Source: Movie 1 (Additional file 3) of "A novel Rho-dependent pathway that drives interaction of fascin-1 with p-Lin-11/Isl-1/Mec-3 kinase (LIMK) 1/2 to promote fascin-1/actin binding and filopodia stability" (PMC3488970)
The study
Fascin-1 is a protein that crosslinks actin filaments into bundles in cell protrusions. The authors ask whether the small GTPase Rho and the kinases downstream of it regulate fascin-1 and its interaction with actin, in mouse myoblasts and human colon carcinoma cells.

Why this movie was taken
It is part of testing the role of Rho kinases, using the inhibitor Y27632. One live SW480 human colon carcinoma cell on laminin was filmed by confocal microscopy before (top row, "Control") and after (bottom row, "+Y27632") the drug. Grey shows lifeact, a small peptide that labels F-actin; the frames and main text say GFP-lifeact, although the file caption says mRFP-lifeact. Left: whole cell; right: enlargement of the boxed 25 × 25 µm region. One image every 2 s for 2 min per condition; the printed clock runs from 00:00 to 02:00 (min:s). The two rows are separate recordings played side by side.

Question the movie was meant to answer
How do F-actin organisation and movement at the cell edge compare in the same cell before and after Rho kinase inhibition?

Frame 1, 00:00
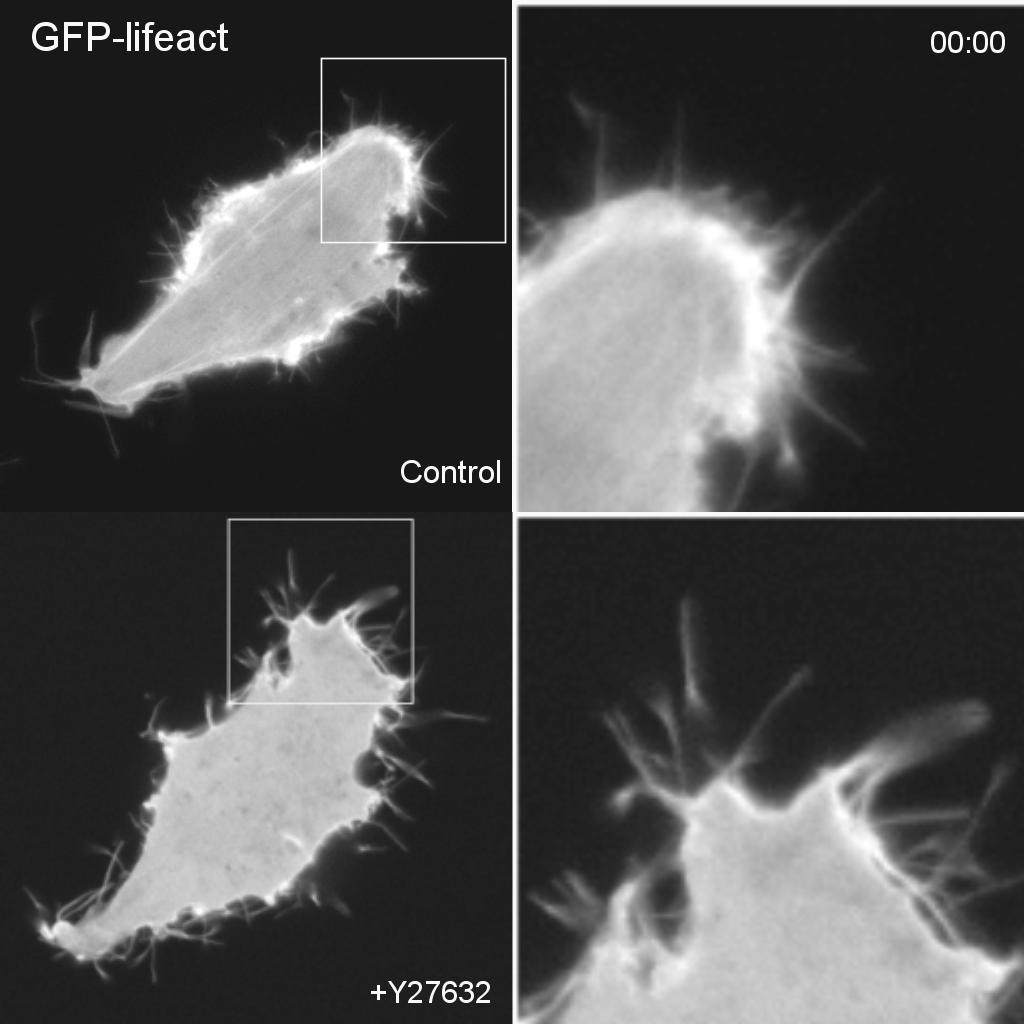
The SW480 carcinoma cell organises its F-actin in two competing ways: contractile bundles across the body, and polymerising networks and bundles at the margin. From other work, Rho activates the Rho kinases (ROCK), which raise myosin II activity and, through LIM kinase, restrain cofilin from severing filaments. At the edge, branched actin drives ruffles and lamellipodia, while fascin-1 packs parallel filaments into stiff filopodial cores. Lifeact reports the F-actin but not fascin-1 itself. Y27632 blocks ROCK, so the comparison asks how much of this edge architecture and movement depends on it.

Before the drug, the elongated cell holds fine actin cables along its long axis and a thick, F-actin-rich rim, probably ruffles or dense cortical meshwork. Short filopodia project from most of the rim, and a few long ones, up to about 13 µm, from the narrow tail. After the drug, which has already acted when this recording begins, the cables are no longer evident and the cell body looks nearly uniform, although unbound lifeact may contribute to that haze. The rim is thinner and scalloped, with concave arcs between pointed corners. Filopodia are more abundant, with about twice the visible total length, sometimes clustered or merged into a broad process, but the longest do not exceed those of the control tail. That fits weakened actomyosin contractility with continued filament assembly and bundling. Movement cannot yet be judged from this single time point.

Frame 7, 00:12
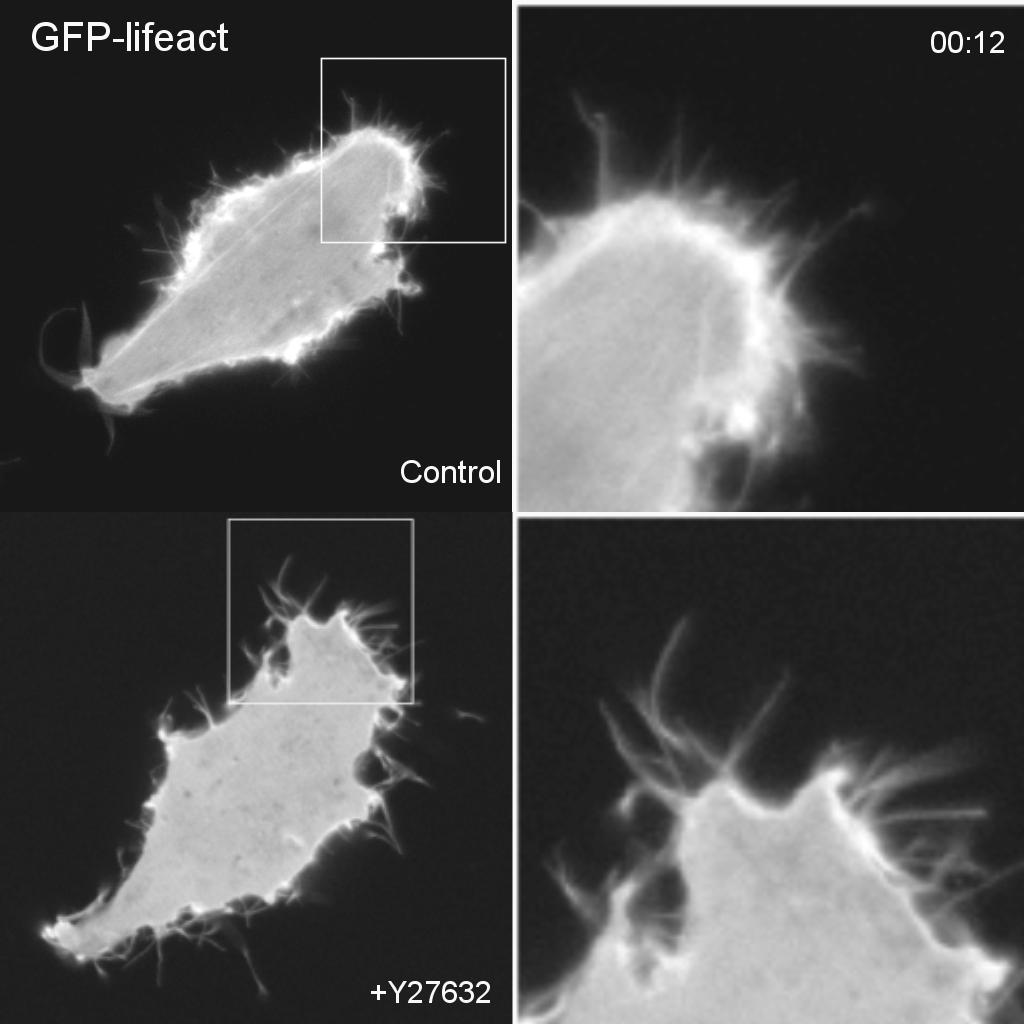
Within seconds, filopodia swing and bend in both conditions while the cell body and main margin hardly move, so their motion does not require the whole edge to advance or retract. Before the drug, a filopodium at the narrow tail curls into a hook, and several around the boxed end tilt, fade or shorten, while the thick F-actin rim and body cables persist.

With ROCK inhibited, the long filopodium at the tip bows and its lower part shifts sideways by about 2 µm, becoming kinked beside its neighbours. The broad process loses its distal signal within about 4 s and gives way to a fan of thin bundles. That seems too fast for ordinary filament disassembly, so it probably splayed or swung out of the confocal plane; the earlier "merged" appearance may have been transient. Such bending implies flexible, pivoting bundles that largely keep their filament cores. The scalloped arcs hold, and no clear difference in speed is established yet.

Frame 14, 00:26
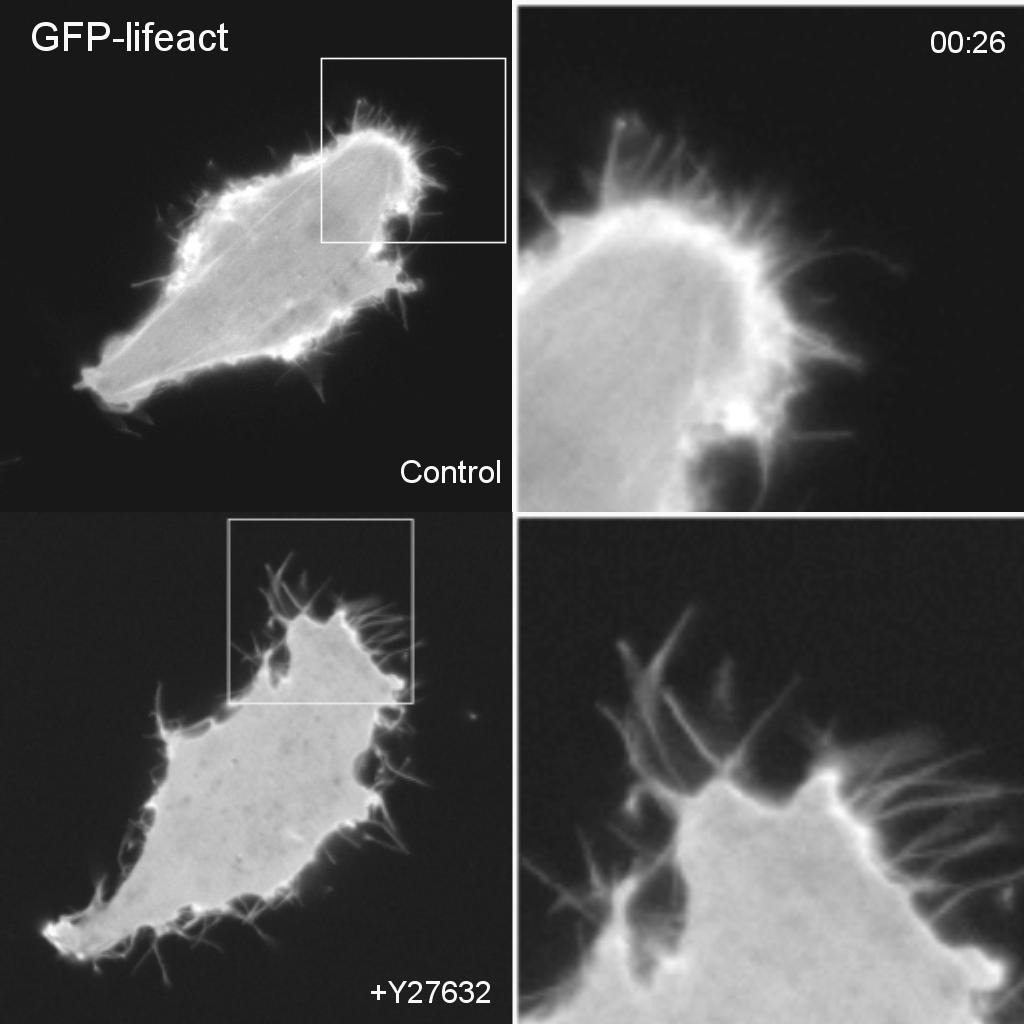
The filopodia keep pivoting and bending about nearly fixed bases, and much of their apparent turnover is probably movement through the thin confocal plane. Before the drug, the hooked filopodium at the tail uncurls, swings outward and fades from view over about 10 s, and the other long tail filopodia also blur or vanish, leaving the tail nearly bare; retraction cannot be excluded. At the boxed end, one filopodium arches. Another loses its angled outer segment but keeps a bright point at its end, as expected if the shaft turns there to run along the optical axis rather than shortening.

With ROCK inhibited, a roughly 5 µm bundle becomes visible at one corner within a few seconds, and an isolated blurred streak appears beyond the margin with no visible base, as expected for filopodia tilted out of focus. A hazy bundle sharpens beside the bowed filopodium until the two touch or cross, and the neighbouring fan repeatedly separates and blurs. This supports the earlier splaying interpretation.

The scalloped margin, and in the control the thick rim and cables, hold steady. Swinging therefore persists without full ROCK activity; Brownian or fluid forces, or residual myosin, could drive it. Faster movement after the drug is still not established.

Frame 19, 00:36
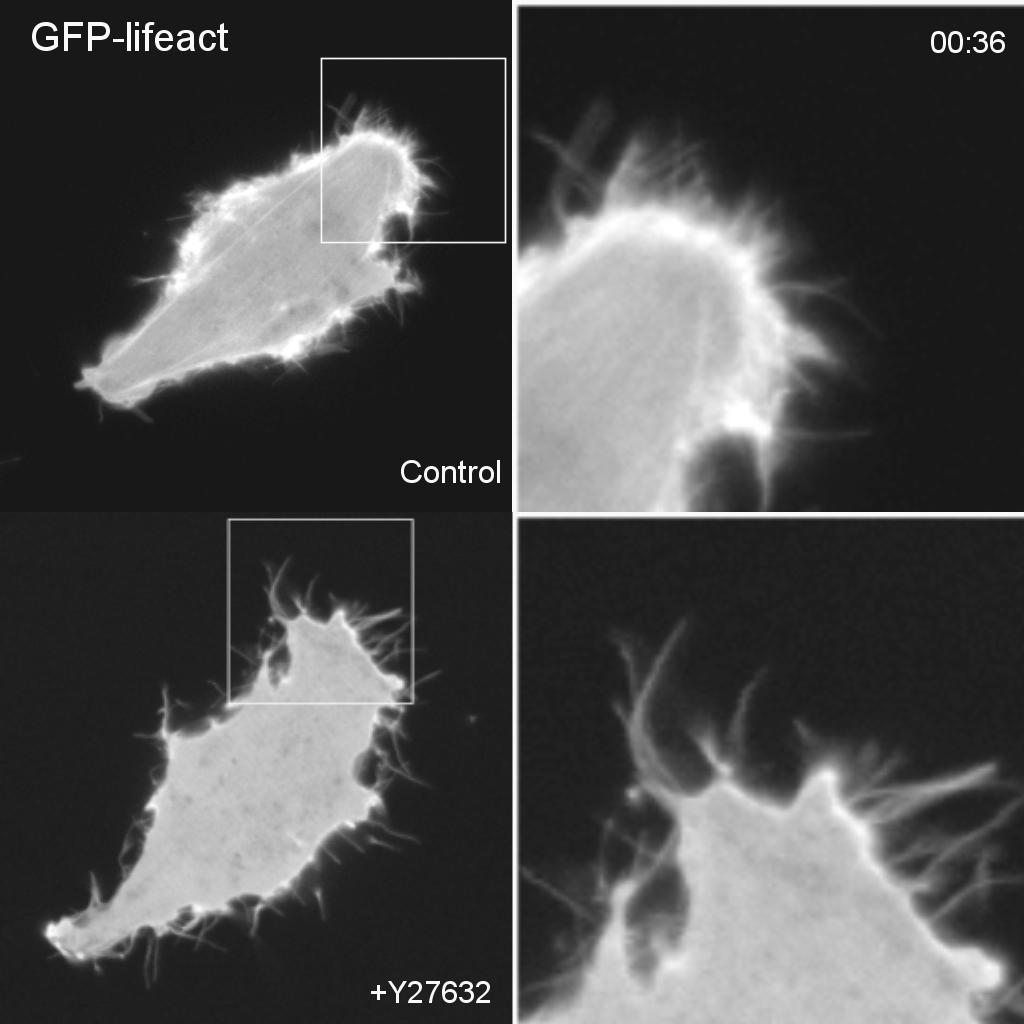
With ROCK inhibited, the filopodia bend and converge side by side while their bases stay put. At the tip corner, the right-hand bundle of a V-shaped pair changes from straight to bowed, its tip moving nearly 2 µm. Its partner blurs distally, then loses about half its visible length within roughly 8 s; that is fast for actin depolymerisation, so it probably tilted out of the confocal plane, though retraction may contribute. The isolated streak drifts toward this bundle and nearly lines up with it before fading, consistent with a filopodium moving through focus.

Beside them, separate filopodia draw together into what looks like one thicker, brighter bundle by 00:36. They may be overlapping or adhering through their membranes; fascin crosslinking across them would require the membranes to fuse.

Before the drug, filopodia are also mobile: the upright one in the box loses its sharp tip, and a blurred streak appears nearby. The control tail end has drawn in slightly, by about half a micrometre since 00:00, while the rest of both margins holds. The drug's clearer signature remains edge architecture and filopodial abundance, not proven speed.

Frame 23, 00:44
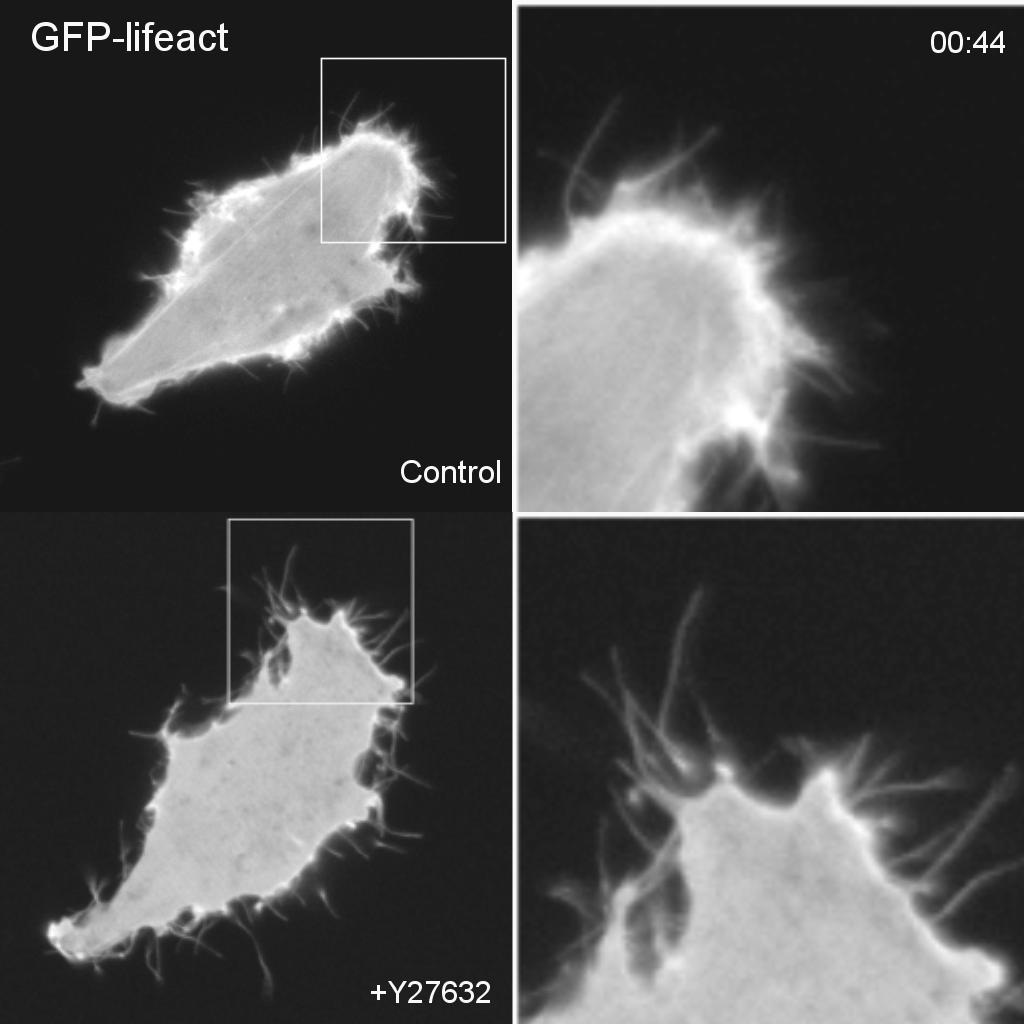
With ROCK inhibited, the apparent thick bundle beside the tip corner comes apart: it is compact until 00:38, blurs and widens by 00:40, and by 00:44 only separate thin filopodia remain. Such quick separation argues against membrane fusion and shared fascin crosslinks, and favours overlap or weak, reversible contact. At the corner itself, the bowed filopodium straightens, its tip moving nearly 2 µm, while neighbours lying along it fan out and cross. The right-hand member of the V-shaped pair swings over its base, its tip crossing about 3 µm in 8 s, then thins. Elastic recoil of stiff actin bundles could help straighten them, but what drives the swinging remains unknown.

Before the drug, blurred streaks resolve into a filopodium about 6 µm long, and a second rises from the nearby tuft, too fast for likely new growth and probably moving into focus. Long filopodia thus also occur at the control's boxed end, where a single plane shows them only intermittently. The thick rim versus thin, scalloped edge persists.

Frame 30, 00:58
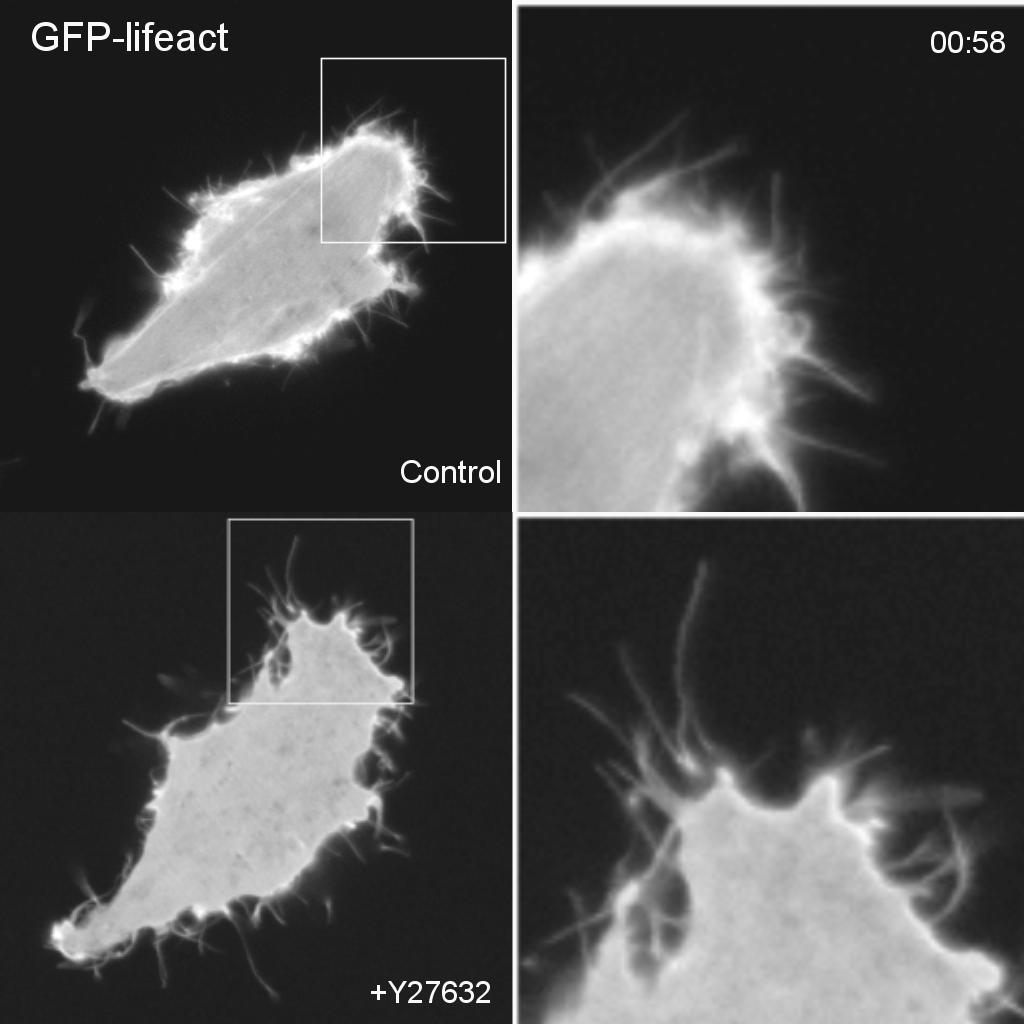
With ROCK inhibited, filopodia on the flank beside the tip corner curl strongly. At 00:44 they are nearly straight and up to about 7 µm long, but by 00:56–00:58 they form a crossing cluster with a strongly curved bundle, although individual identities are uncertain. Such bending exceeds simple pivoting; in other cells, twisting and inward pulling of the actin core can buckle filopodia (PMC8960877), but fluid drag or Brownian motion could contribute. A neighbour swings to horizontal, then blurs, probably by moving or tilting out of focus.

The long tip filopodium behaves differently: its end advances steadily by about 1.5 µm in 14 s. That rate suits actin assembly at the tip, though straightening or tilting into the plane could also explain it.

Before the drug, one filopodium's tip sweeps about 3 µm, and a kinked filopodium roughly 10 µm long appears at the tail, so long, flexible filopodia do not require ROCK inhibition. The control margin is no longer still. At the notch beside the boxed end, a broad-based, F-actin-rich spike comes to point about 4 µm outward. At the other pole, the narrow tail draws in from its end and underside, having lost roughly a sixth of its end area since 00:00. The treated tail keeps its area, so this may be actomyosin-driven retraction that needs ROCK.

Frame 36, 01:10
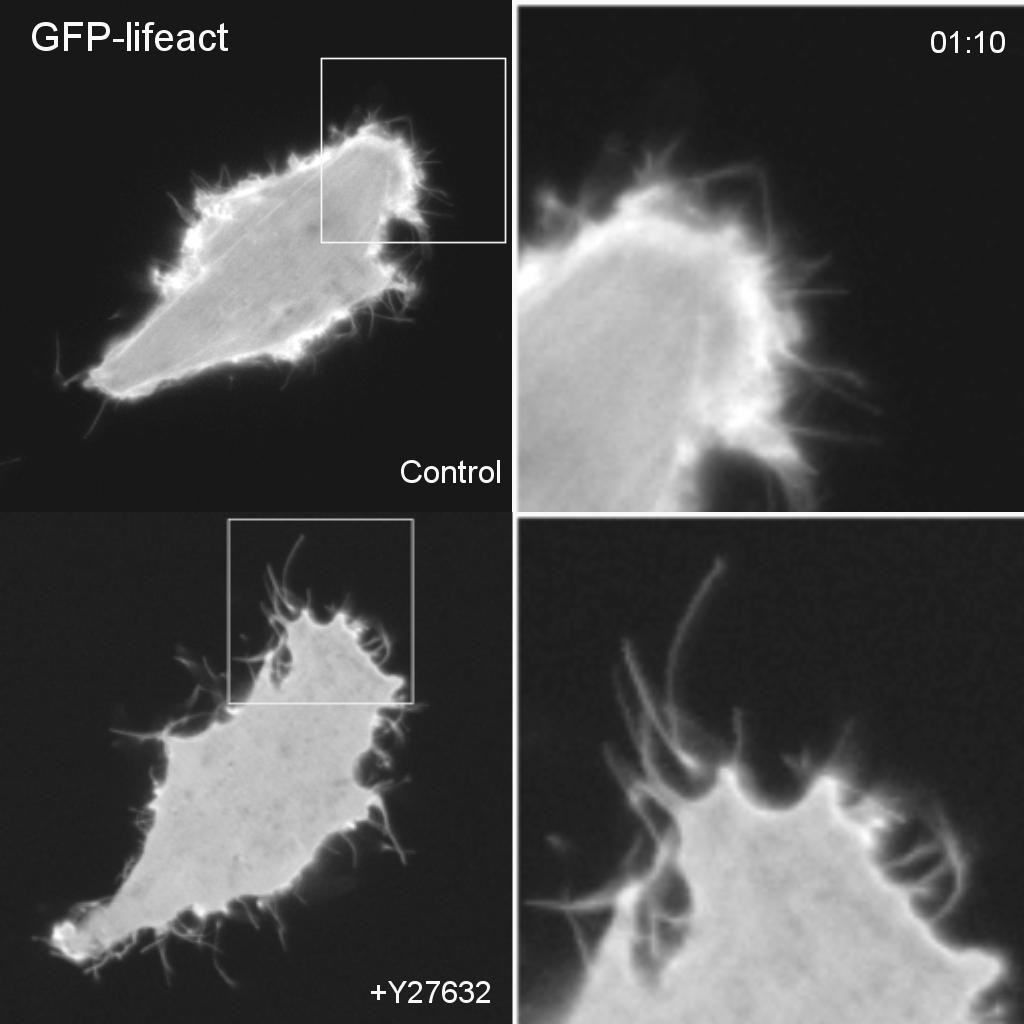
With ROCK inhibited, the filopodia at the tip corner swing into near-parallel alignment about almost fixed bases. The outermost shaft rotates inward until its tip, after travelling roughly 3 µm in 12 s, almost meets its neighbour's; they may touch, but both remain distinguishable. On the inner shoulder of the same corner, a short filopodium pivots from slanted to upright and looks longer, although tilting into focus could account for that. The long tip filopodium bows sideways without clearly continuing the advance seen earlier, so the case for sustained tip assembly weakens.

The curled flank cluster largely keeps its arch, unlike the freely swinging shafts. Contact between neighbours or with the laminin may hold it bent, which simple Brownian wobble would not predict.

Before the drug, two filopodia at the boxed end form a sharp angle, either by meeting at their tips or as one kinked bundle, and the kinked tail filopodium swings outward by several micrometres. The spike at the notch swings outward and blurs at its end, as if its whole base pivots. The tail keeps drawing in, its end area falling by nearly a tenth in 12 s, while the treated tail and scalloped arcs hold. Filopodial sweeping occurs in both conditions, but tail retraction is evident only before the drug.

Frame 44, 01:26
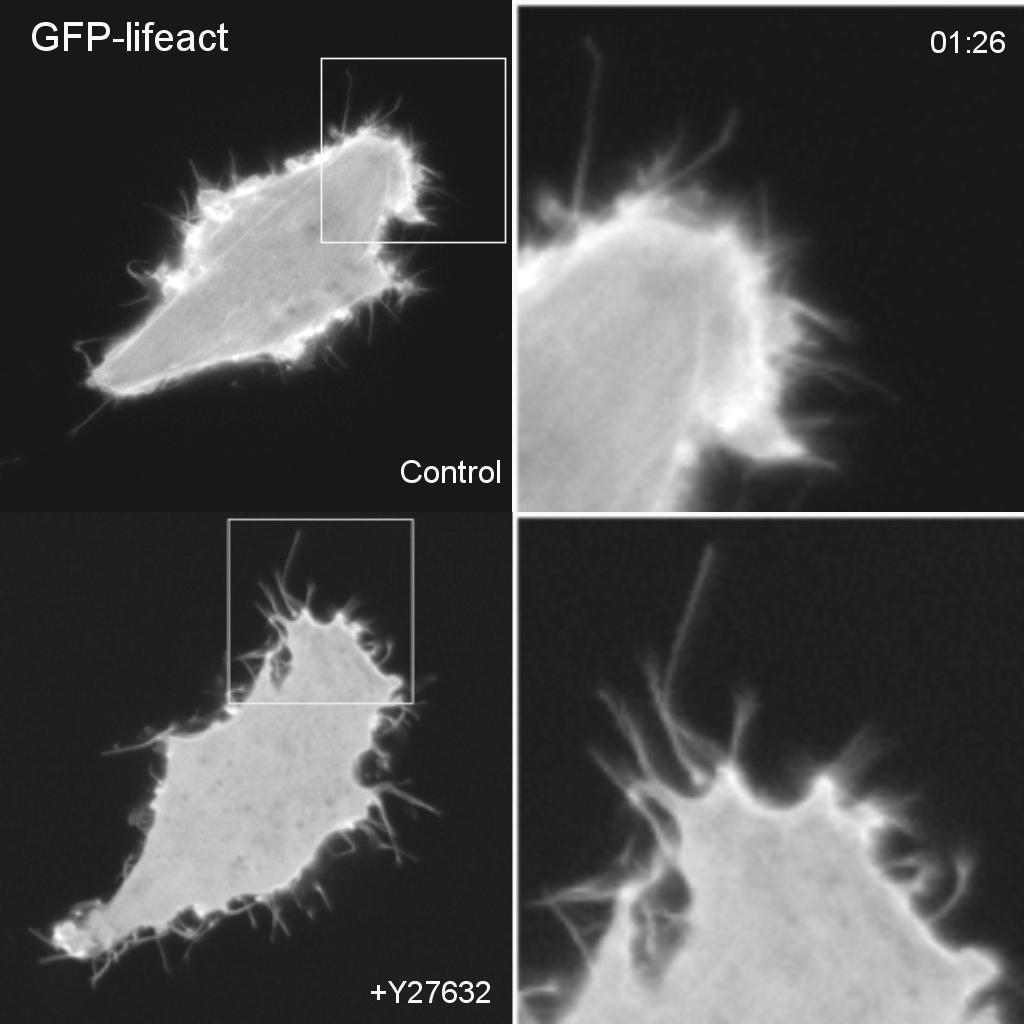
Filopodia in both conditions keep changing shape faster than actin assembly plausibly allows, so bundles already built are being bent and swung rather than rebuilt. Before the drug, a filopodium about 8 µm long appears at the boxed end: a faint haze at 01:16, curved and blurred at 01:18, then sharp and straighter by 01:26. It almost certainly swung into focus, so single planes undercount long control filopodia. Another, about 5 µm long, emerges nearby, while a tail filopodium curls into a hook.

With ROCK inhibited, the near-aligned tip-corner filopodia spread apart again by 01:26, so any contact was reversible. The long filopodium's outer shaft straightens with little tip displacement, leaving a sharp bend where it meets or crosses a neighbour, perhaps a point of contact. The flank arch held until about 01:16, then lost its outer curve, leaving smaller curls; this weakens my earlier idea of stable pinning, although release from an attachment is possible.

The control tail goes on drawing in, its end area now about 30% below that at 00:00, whereas the treated tail has barely changed. The control notch has become an angular corner where the spike stood. Slow margin remodelling therefore separates the two recordings better than filopodial motion, which still reveals no clear speed difference.

